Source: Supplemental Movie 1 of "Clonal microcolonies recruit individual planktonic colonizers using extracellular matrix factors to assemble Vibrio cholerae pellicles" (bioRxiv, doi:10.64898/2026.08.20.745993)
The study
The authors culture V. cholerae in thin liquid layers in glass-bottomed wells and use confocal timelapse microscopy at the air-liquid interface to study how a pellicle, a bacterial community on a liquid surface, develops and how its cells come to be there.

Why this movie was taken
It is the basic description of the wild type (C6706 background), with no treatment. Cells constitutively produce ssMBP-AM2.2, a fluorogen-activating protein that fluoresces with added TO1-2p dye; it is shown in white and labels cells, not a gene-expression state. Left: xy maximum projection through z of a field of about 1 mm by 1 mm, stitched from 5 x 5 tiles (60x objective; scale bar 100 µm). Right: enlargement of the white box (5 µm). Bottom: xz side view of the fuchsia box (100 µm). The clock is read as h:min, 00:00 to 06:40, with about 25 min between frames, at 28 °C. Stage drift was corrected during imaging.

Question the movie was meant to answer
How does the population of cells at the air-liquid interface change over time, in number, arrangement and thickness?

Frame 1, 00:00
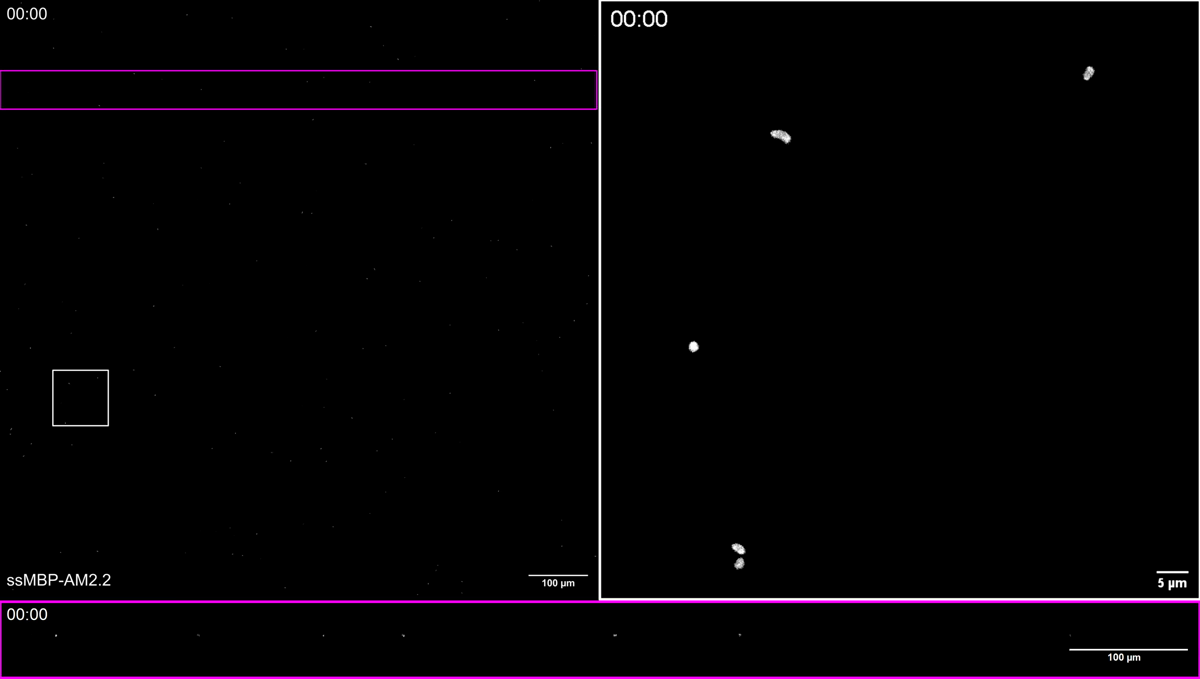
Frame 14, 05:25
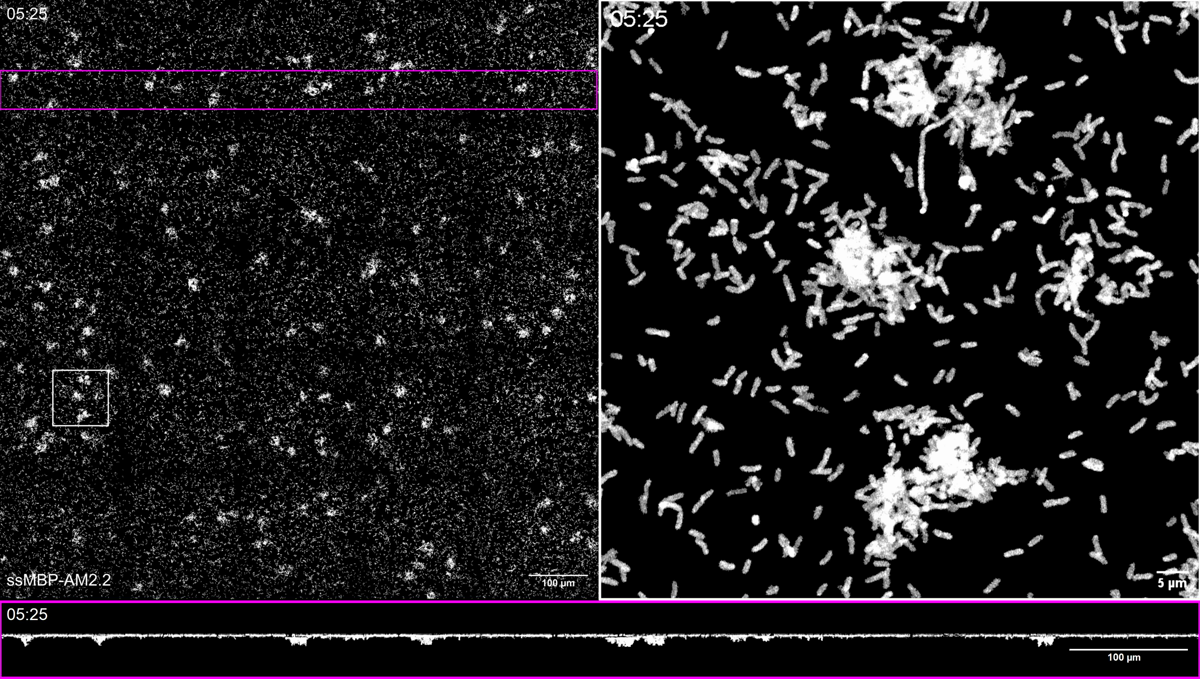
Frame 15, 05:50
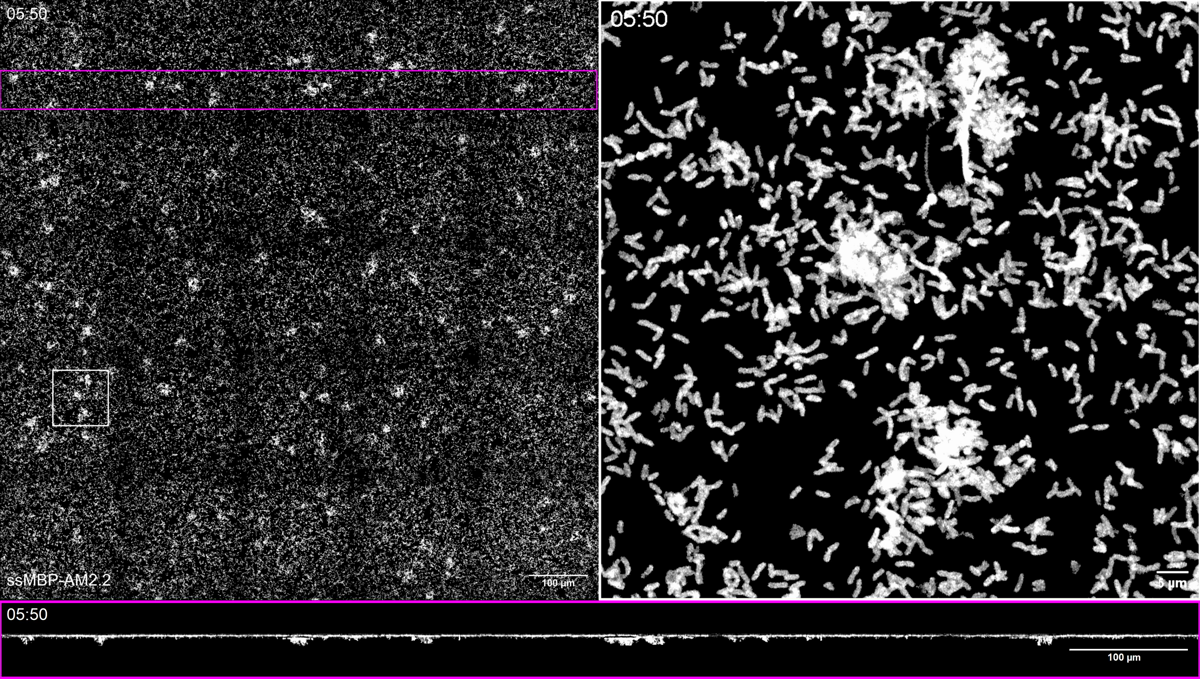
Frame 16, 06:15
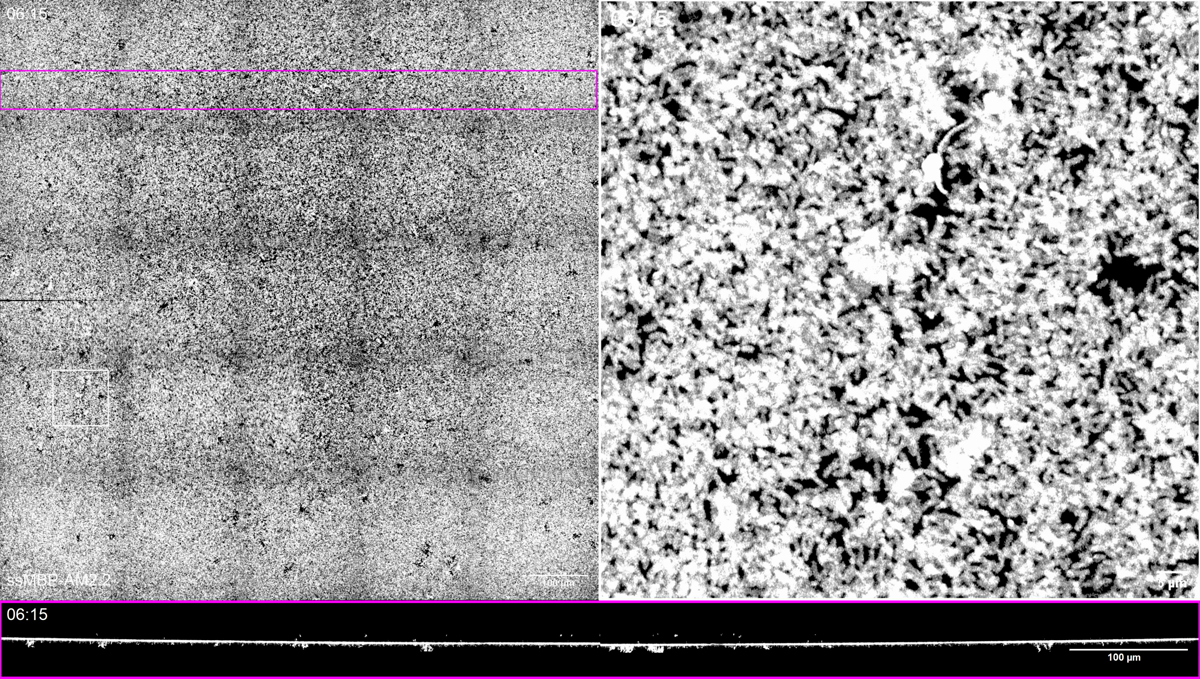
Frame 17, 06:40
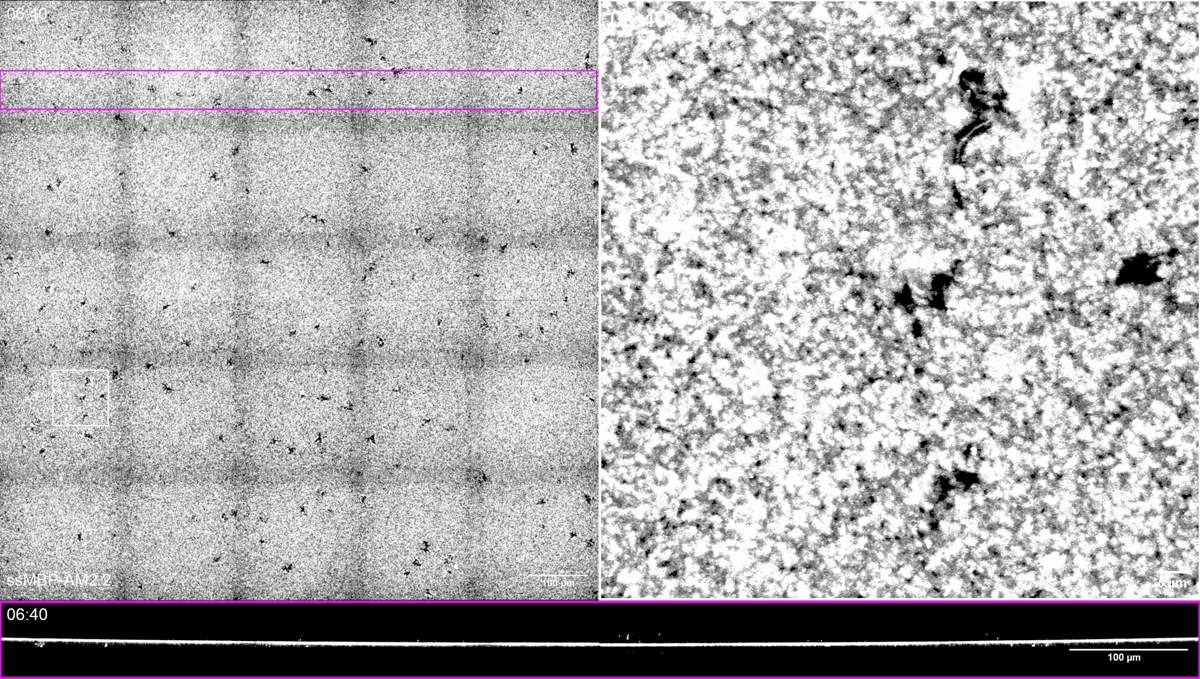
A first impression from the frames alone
The interface goes from sparse to packed within one 25-minute interval, too fast for division of resident cells. Frames: gap cells are still individually resolvable at 05:50. At 06:15 the same area is a near-confluent, overlapping sheet, with cover rising from about 30% to 89% (note 3), and the change spans the whole field with no advancing front. Inference: this would need a doubling of about 16 minutes or less, against 35-40 minutes for founder lineages in the same movie. Mass arrival from the liquid below is therefore the simplest reading, implying a large unseen planktonic reservoir and a switch-like trigger such as oxygen depletion below, a quorum-sensing threshold, or onset of adhesin or matrix capture. Arrival itself is not seen, and lateral surface flow or a passive carry-up remain possible.

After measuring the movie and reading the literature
Surface fills by recruitment; final jump is confounded
In one movie, cholera bacteria cover the liquid surface in steady doublings and then seem to fill it within one 25-minute interval, but that step coincides with a change in how the frames were reconstructed, so its speed cannot be trusted, and filling by cells from the liquid is already the paper's main result.

What could not be tested comes first: raw image stacks are unavailable and the event occurs once, in the only wild-type timelapse provided, so its true size cannot be measured.

The first reader saw something present in the movie. Gap cover between microcolonies rises from 0.20 to 0.89 between 05:50 and 06:15, in 25 of 25 sub-fields, with no front. It breaks the kinetics: gap cover had doubled every 24.8 min, which predicts 0.38. Mean gap intensity agrees, about 2-fold per step and then 4.3-fold.

What fills the gaps is settled by the paper rather than by this movie. Red and green cells mix between single-colour microcolonies, so individual planktonic cells are recruited. Steady doubling before the step would follow if attachment tracks a growing planktonic population (inference); no trigger is needed to 05:50.

The speed of the last step is less secure. Displayed frames are reconstructions: objects in a single z-slice, taken as unattached or swimming, were removed and the rest rebuilt one by one; the final time step was left out of the plots because objects could not be separated. At frame 16 the side view, flat until then, becomes curved, as the meniscus in Fig 1A. All 14 specks found above the sheet average the old plane, row 30.7 against 39.3; the largest object goes from 14% to 99.9% of the signal; a dark line appears at the midline. The inference is that touching cells became one object, so flattening and swimmer removal stopped acting. Before and after are not measured alike.

Evidence against that being the whole story: a toy simulation of the filter produced about 2-2.8-fold per density doubling, not the observed jump, and the midline line is gone in frame 17. A real acceleration remains possible, about 30%.

Compression is excluded as the cause: 16 of 19 late holes sit at former microcolonies, with only about 1.2% linear contraction. A quorum-sensing threshold is disfavoured, since mutant attachment falls at 6-7 h of pre-culture (Fig 3B). Oxygen was not measured.

No other movie decides: Movie 2 rises smoothly but ends where the step begins, and Movies 3-5 last seconds. 'Confluent' panels in Figs 1B and 4A still show gaps. Opened papers describe progressive coverage, and I found no 25-minute switch in the passages read.

Verdict: observation confirmed; recruitment supported but already in the source; the rate, switch and trigger not supported. The cheap decisive check is the unfiltered stacks from 05:25 to 06:40.

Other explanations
A. Pure artefact, density merely doubled: 25%. For: regime change at that frame. Against: simulation falls short; frame 16 is visibly packed.
B. Genuine faster-than-exponential capture: 35%; any named trigger under 10%. For: 25 of 25 sub-fields above extrapolation. Against: one event, confounded. A quorum-sensing threshold is disfavoured by Fig 3B: delta-mshA attachment peaks at 5 h of pre-culture and falls at 6-7 h as the high-density reporter rises (a mutant without pili, so indirect). Oxygen was not measured. Budget (inference): about 0.24 extra cells per square micrometre would empty about 2.4e9 cells/mL over the <100 micrometre central depth of Fig 1A, or need lateral supply.
C. Division of residents alone: under 5%. It needs about 12 min doubling from raw gap cover, 7.6 min from the Poisson load (arithmetic), subject to the same confound; mixed colours also argue against it.
D. Lateral compression: under 2% as the cause. 16 of 19 detected frame-17 holes lie within 10 px of a frame-13 microcolony (random 9%, maximum 37% in 500 draws); matched positions scale by 0.987-0.988, a 1.2-1.3% linear contraction, far too small. It would raise density only about 2.5%. Small local flow is untested.
E. Display gain, saturation or focus alone: under 5%.
Rivals overlap: A and B are the two extremes of explanation 2.

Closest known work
Nearest: the source preprint (opened): same movie, same conclusion that planktonic recruits make the sheet. Left as new: only the possible acceleration in the final interval, unproven. PMC8157956 (opened, passages): V. cholerae pellicle goes from founder microcolonies to rising coverage to confluency, at a liquid-liquid interface; no single-cell rate in the passages read. PMC6499031 (opened, passages): B. subtilis interface becomes progressively denser until a monolayer forms, with bulk density dropping after maturity; slower, other species. PMC9005697 (opened, passages): introduction states B. subtilis swims up the oxygen gradient and accumulates at the surface. PMC9561665, PMC4036044, PMC9777591: search listings only, not opened.

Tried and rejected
Against my artefact reading: the percolation simulation did not reproduce the full jump (geometry and swimmer load are my assumptions); no clean tile step at the side-view midline in the sub-pixel test; the row-300 line is absent in frame 17 although the profile is still curved; one of five frame-17 specks is off the old plane; threshold-free intensity also breaks. Against the first reader: no trigger measured; Fig 3B disfavours a quorum threshold. Display scaling alone rejected; advancing front rejected; compression rejected as cause. Failed tests: residents cannot be followed across the step (best window correlation up to 0.75 for frames 14-15, at most 0.36 for 15-16), and direct registration of colonies to holes was too weak, so hole matching was used instead.

